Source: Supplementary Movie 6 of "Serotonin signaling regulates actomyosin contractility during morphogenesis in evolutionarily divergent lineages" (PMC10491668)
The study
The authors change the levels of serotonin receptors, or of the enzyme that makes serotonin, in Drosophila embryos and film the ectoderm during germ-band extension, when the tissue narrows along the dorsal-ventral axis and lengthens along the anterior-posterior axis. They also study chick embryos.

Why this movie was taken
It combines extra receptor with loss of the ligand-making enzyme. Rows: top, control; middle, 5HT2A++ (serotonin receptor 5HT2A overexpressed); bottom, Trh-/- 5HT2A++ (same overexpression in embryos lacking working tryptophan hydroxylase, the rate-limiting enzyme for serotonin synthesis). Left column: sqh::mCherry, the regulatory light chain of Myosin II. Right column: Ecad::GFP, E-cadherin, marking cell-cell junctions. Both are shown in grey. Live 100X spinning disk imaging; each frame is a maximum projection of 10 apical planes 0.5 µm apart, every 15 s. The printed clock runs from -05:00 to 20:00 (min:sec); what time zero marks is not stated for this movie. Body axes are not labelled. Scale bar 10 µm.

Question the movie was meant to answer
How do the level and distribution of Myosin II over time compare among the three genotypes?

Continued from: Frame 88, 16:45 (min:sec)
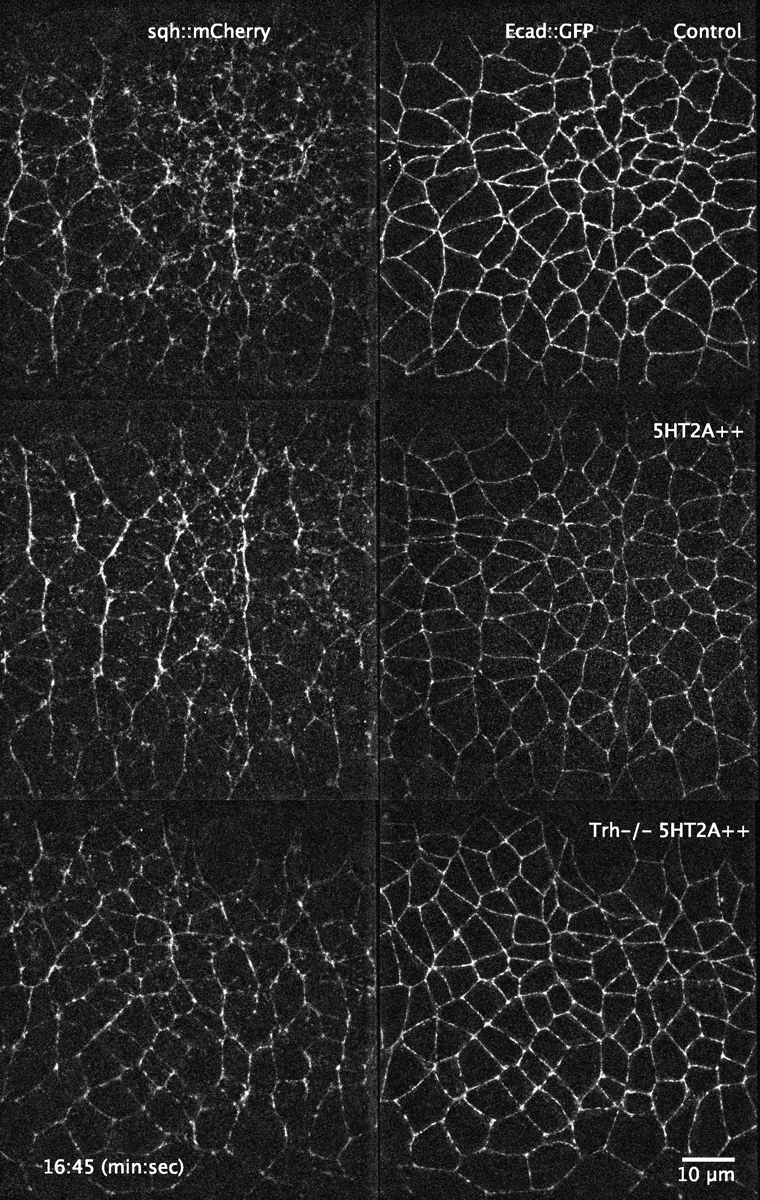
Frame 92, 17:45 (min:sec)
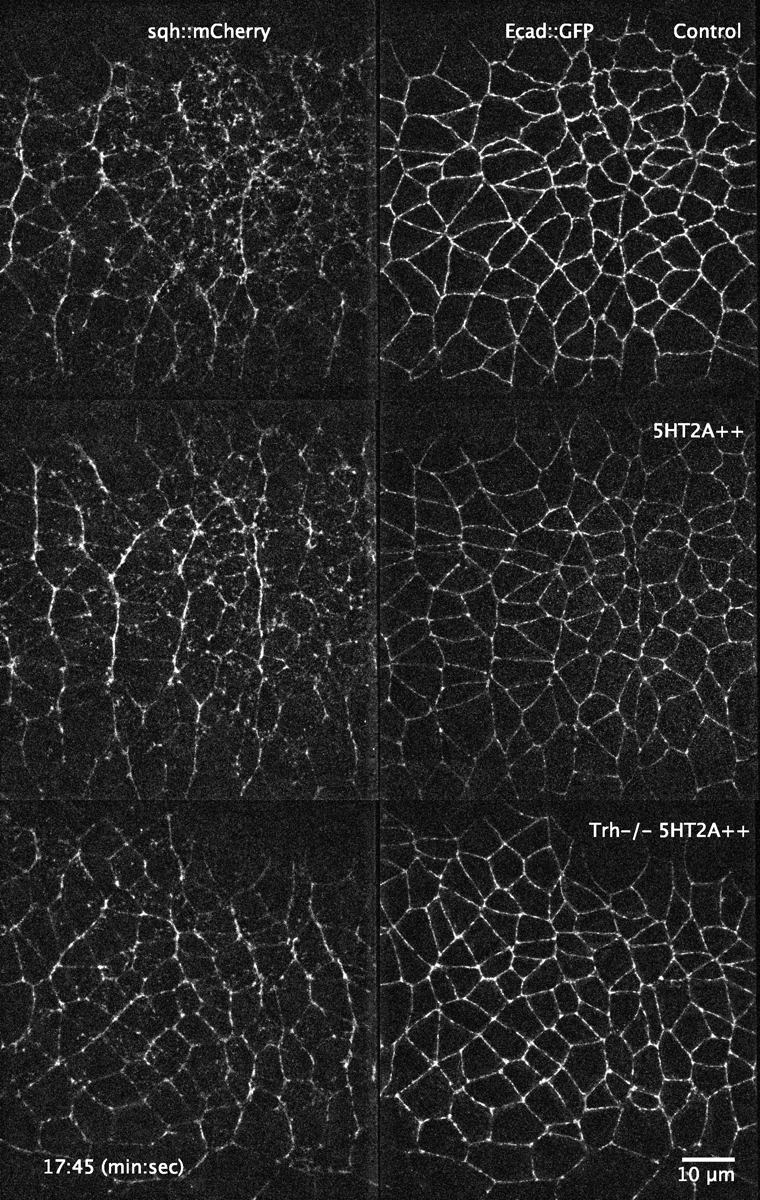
Receptor-driven medial pulsing in 5HT2A++ completes another cycle while its polarised cables hold. Fine foci over the central cells gather into compact clusters by 17:15, one beside the central cables and another near their ends. The first is reduced to a junction-like segment by 17:30, and by 17:45 both have mostly dispersed into speckles. The forked cable stays continuous, and its arm links across an oblique junction to the neighbouring cable. The far end of the central cable loses its brightness, so motor loss within a cable can be confined to individual junctions, probably through local Rho1 activity or load.

In the control, the straight cable through the small-celled group thins and becomes beaded while the medial meshwork stays dense. E-cadherin junctions there become strongly kinked again, supporting recurrent slack under medial pulses.

Trh-/- 5HT2A++ relinks its edge cable into a line several cells long and strengthens other polarised segments. Its dimming was therefore reversible, but strong medial clusters are still missing, consistent with a serotonin requirement.

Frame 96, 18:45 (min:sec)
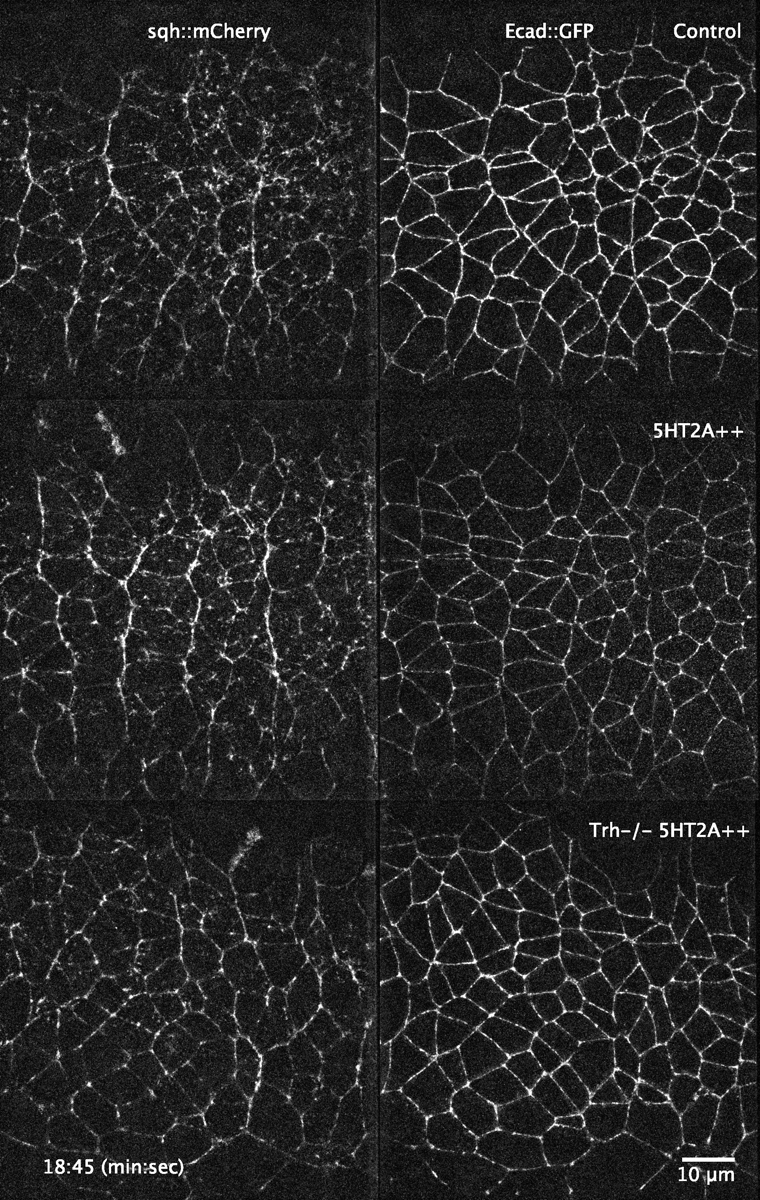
Some ectodermal cells now appear to be entering cytokinesis, a use of Myosin II separate from extension. In one enlarged cell near the same tissue edge in both 5HT2A++ and Trh-/- 5HT2A++, a diffuse Myosin II patch appears by 18:15 and condenses into a bar about 12 to 13 µm long, by 18:30 in 5HT2A++ and by 18:45 in Trh-/- 5HT2A++. This is probably the equatorial contractile ring. The near-simultaneous timing suggests that these embryos are close in mitotic schedule, although Trh-/- 5HT2A++ began to converge four to five minutes later, and that this assembly does not need Trh.

In 5HT2A++, medial foci gather between the central cables from 18:00 to 18:15, then disperse, leaving a short band across the cable direction near the cables' ends. The forked and central cables hold, while the opposite-side line brightens and then thins.

The control's medial meshwork peaks near 18:15, then fades; many kinked E-cadherin junctions remain. In Trh-/- 5HT2A++ the edge cable fragments while one polarised segment thickens. Its medial pool stays weak, so the medial excess still appears to require serotonin.

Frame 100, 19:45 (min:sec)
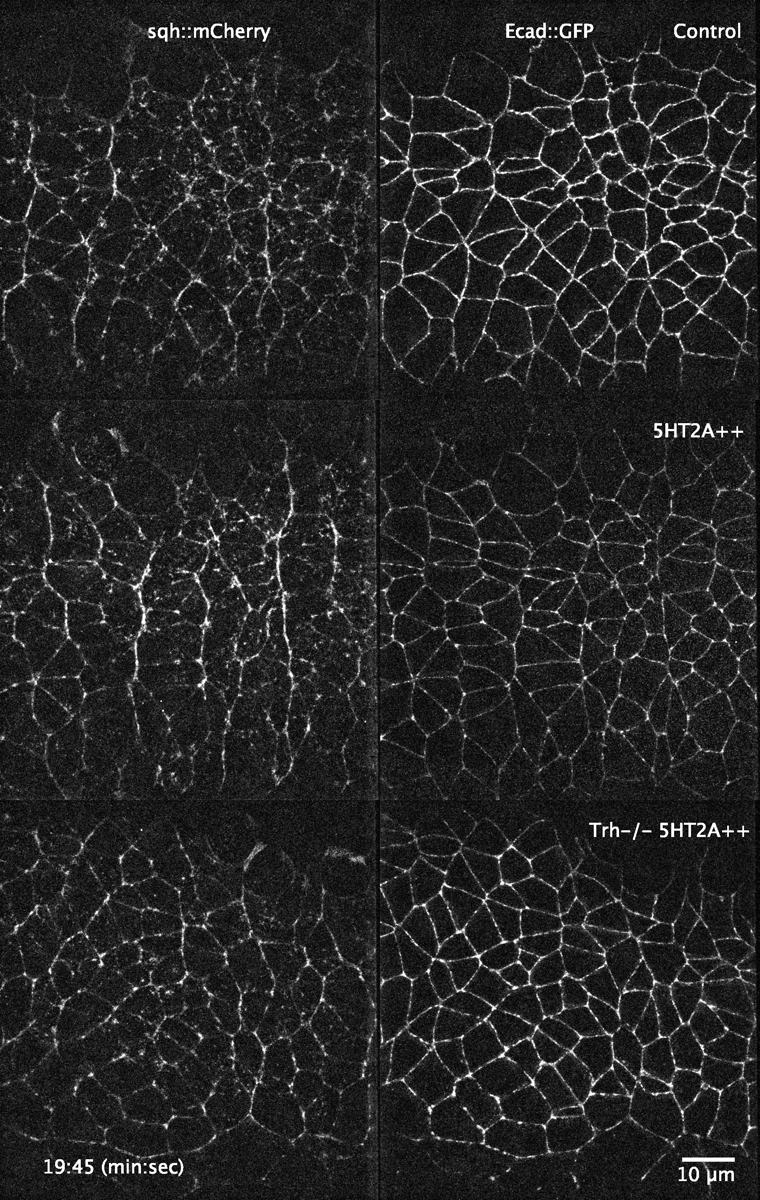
The presumed cytokinetic rings are now constricting at the same speed in both overexpressing embryos. The first Myosin II bar shortens steadily from about 12 to 7 µm in a minute in 5HT2A++, and from about 13 to 7 µm in Trh-/- 5HT2A++. Such steady, matched closure supports a contractile ring over an ordinary medial pulse and suggests that ring constriction needs neither Trh nor serotonin, though E-cadherin shows no clear furrow. A neighbouring patch becomes a second, curved accumulation in 5HT2A++; in Trh-/- 5HT2A++ a second diffuse patch at 19:00 condenses by 19:30. A faint streak also appears beside an enlarged cell at the control's corresponding edge by 19:45.

In 5HT2A++, medial foci peak around the ends of the central cables by about 19:15, then thin. The forked cable stays thick and fills in toward the dividing cells, perhaps under shared tension, and the opposite-side line becomes more continuous again.

The control's medial meshwork becomes finer and its straight cable fragments, while kinked E-cadherin junctions persist. Trh-/- 5HT2A++ loses its thickened segment to thin outlines and sparse speckles, so its cables remain much weaker than those of 5HT2A++.

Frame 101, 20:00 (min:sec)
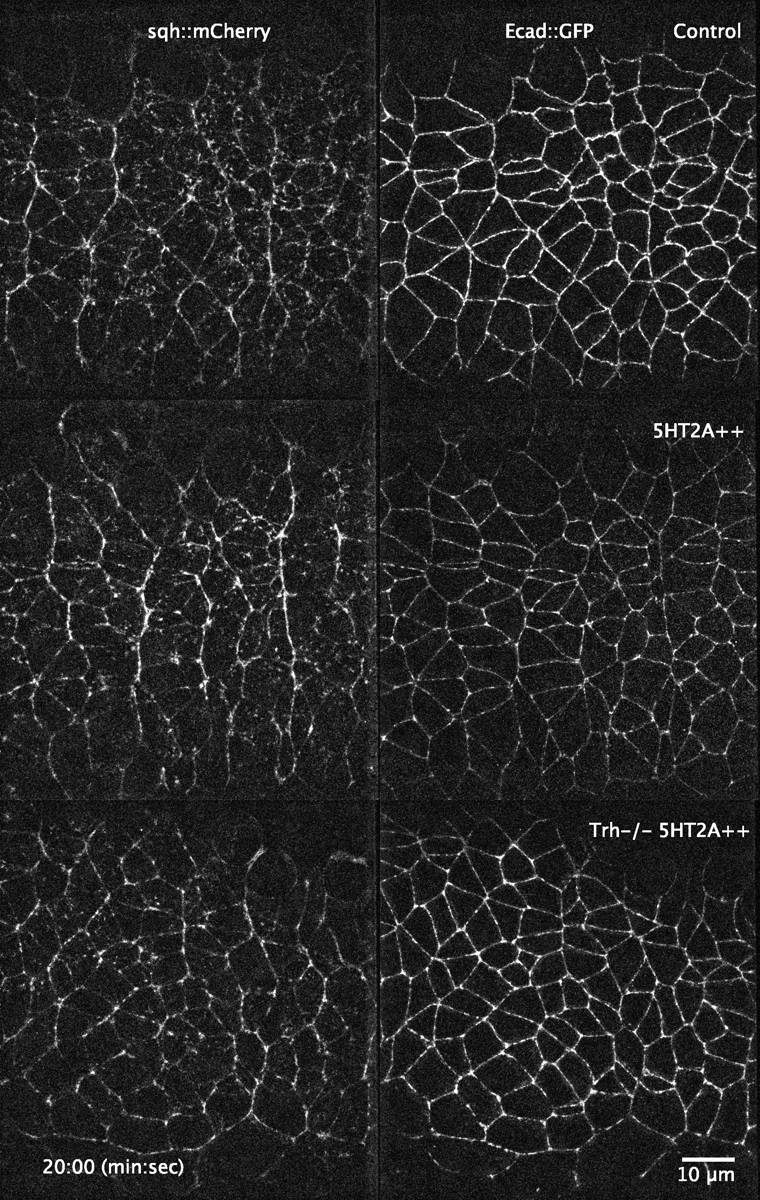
Little changes in these last 15 seconds, so the contrast between genotypes holds to the end. In 5HT2A++, the thick polarised Myosin II cables persist while the medial pool keeps turning over: a small apical cluster appears between two central cables, and foci near the cables' ends align into an oblique line meeting the longest cable, probably on a junction.

The first presumed cytokinetic bars shorten further, to between 5 and 6 µm in both overexpressing embryos, consistent with rings still closing.

The control retains its fine medial meshwork and kinked junctions. Trh-/- 5HT2A++ keeps thin outlines and sparse foci, below the control on favoured junctions and far below it over the apices. Across the movie, extra receptor thus strengthens and stabilises polarised junctional Myosin II more than it enlarges the medial pool, and losing Trh removes this junctional excess and nearly all bright medial foci. This supports serotonin-dependent signaling, probably through Rho1, though the later start of convergence in Trh-/- 5HT2A++, single embryos and the lack of Trh-/- alone here leave open staging or a general Trh effect on Myosin II.

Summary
The ectoderm extends through Myosin II pulling on E-cadherin junctions, in pulsed medial-apical networks and polarised junctional cables; from other work, Rho1 and Rho kinase activate both downstream of GPCRs. All three sheets narrowed along the cables and lengthened across them, supporting the cables as anterior-posterior interfaces. The control was already converging at -05:00. 5HT2A++ was first stretched along the cables and switched to narrowing at about -03:00, Trh-/- 5HT2A++ at about 01:30. Lengthening peaked at about 4 to 5% per minute in all three. Neighbour exchanges completed in each, for example in 5HT2A++ at 02:00–03:15, Trh-/- 5HT2A++ near 04:45 and 08:30, and the control near 11:00.

5HT2A++ showed coarse apical clusters from about 01:30, then from 07:30 thick cables several cells long, some lasting minutes. The control kept a fine medial meshwork and cables that broke and reformed. Trh-/- 5HT2A++ kept thin polarised lines and weak speckles. Presumed cytokinetic bars appeared in both overexpressing embryos from 18:15.

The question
Partly answered. On favoured junctions 5HT2A++ overtook the control by 04:45, led by about 40% at 06:45, and by only about a tenth at 14:00, as the control caught up. Its medial pool was never clearly larger than the control's. Trh-/- 5HT2A++ stayed below 5HT2A++ throughout, reaching about three quarters of its junctional level at 14:00, with almost no bright medial foci. Polarity was held best by 5HT2A++; the control lost nearly all of its own around 07:30 and recovered, and Trh-/- 5HT2A++ declined late.

This supports the receptor's excess needing serotonin, with a limit: Trh-/- 5HT2A++ converged four to five minutes later. Allowing for that lag closes much of the early junctional gap, but not the medial gap or the lower junctional peak. These are single embryos with unknown display scaling. Trh-/- alone is not shown here; the paper's supplement reports unaffected junctional Myosin II, although medial foci look sparse in its movie of that mutant.

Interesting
First, the control extended while its junctional polarity was lowest (07:30), then slowed to about 1% per minute after 10:00 while its cables were strong. Cables may order cells at parasegment and stripe boundaries [PMC4915814], with the posterior endoderm's pull adding extension. The timing is clear, the cause a guess; imaging boundary markers and the endoderm together would test it.

Second, control junctions became kinked where medial Myosin II was dense (11:45, 16:00), whereas those of 5HT2A++, with a similar medial pool, looked straighter. Higher junctional tension may remove slack. I judged kinking by eye, so confidence is moderate; laser ablation and tracing of junction shape would test it.

Third, the bars closed from about 12–13 to 5–6 µm in about 90 seconds at the same pace in both overexpressing embryos, and similar bars appear in the paper's control and Trh mutant movie. They are probably contractile rings, making division a staging clock and suggesting that this Myosin II use does not need Trh; histone and membrane markers with deeper stacks would confirm it.

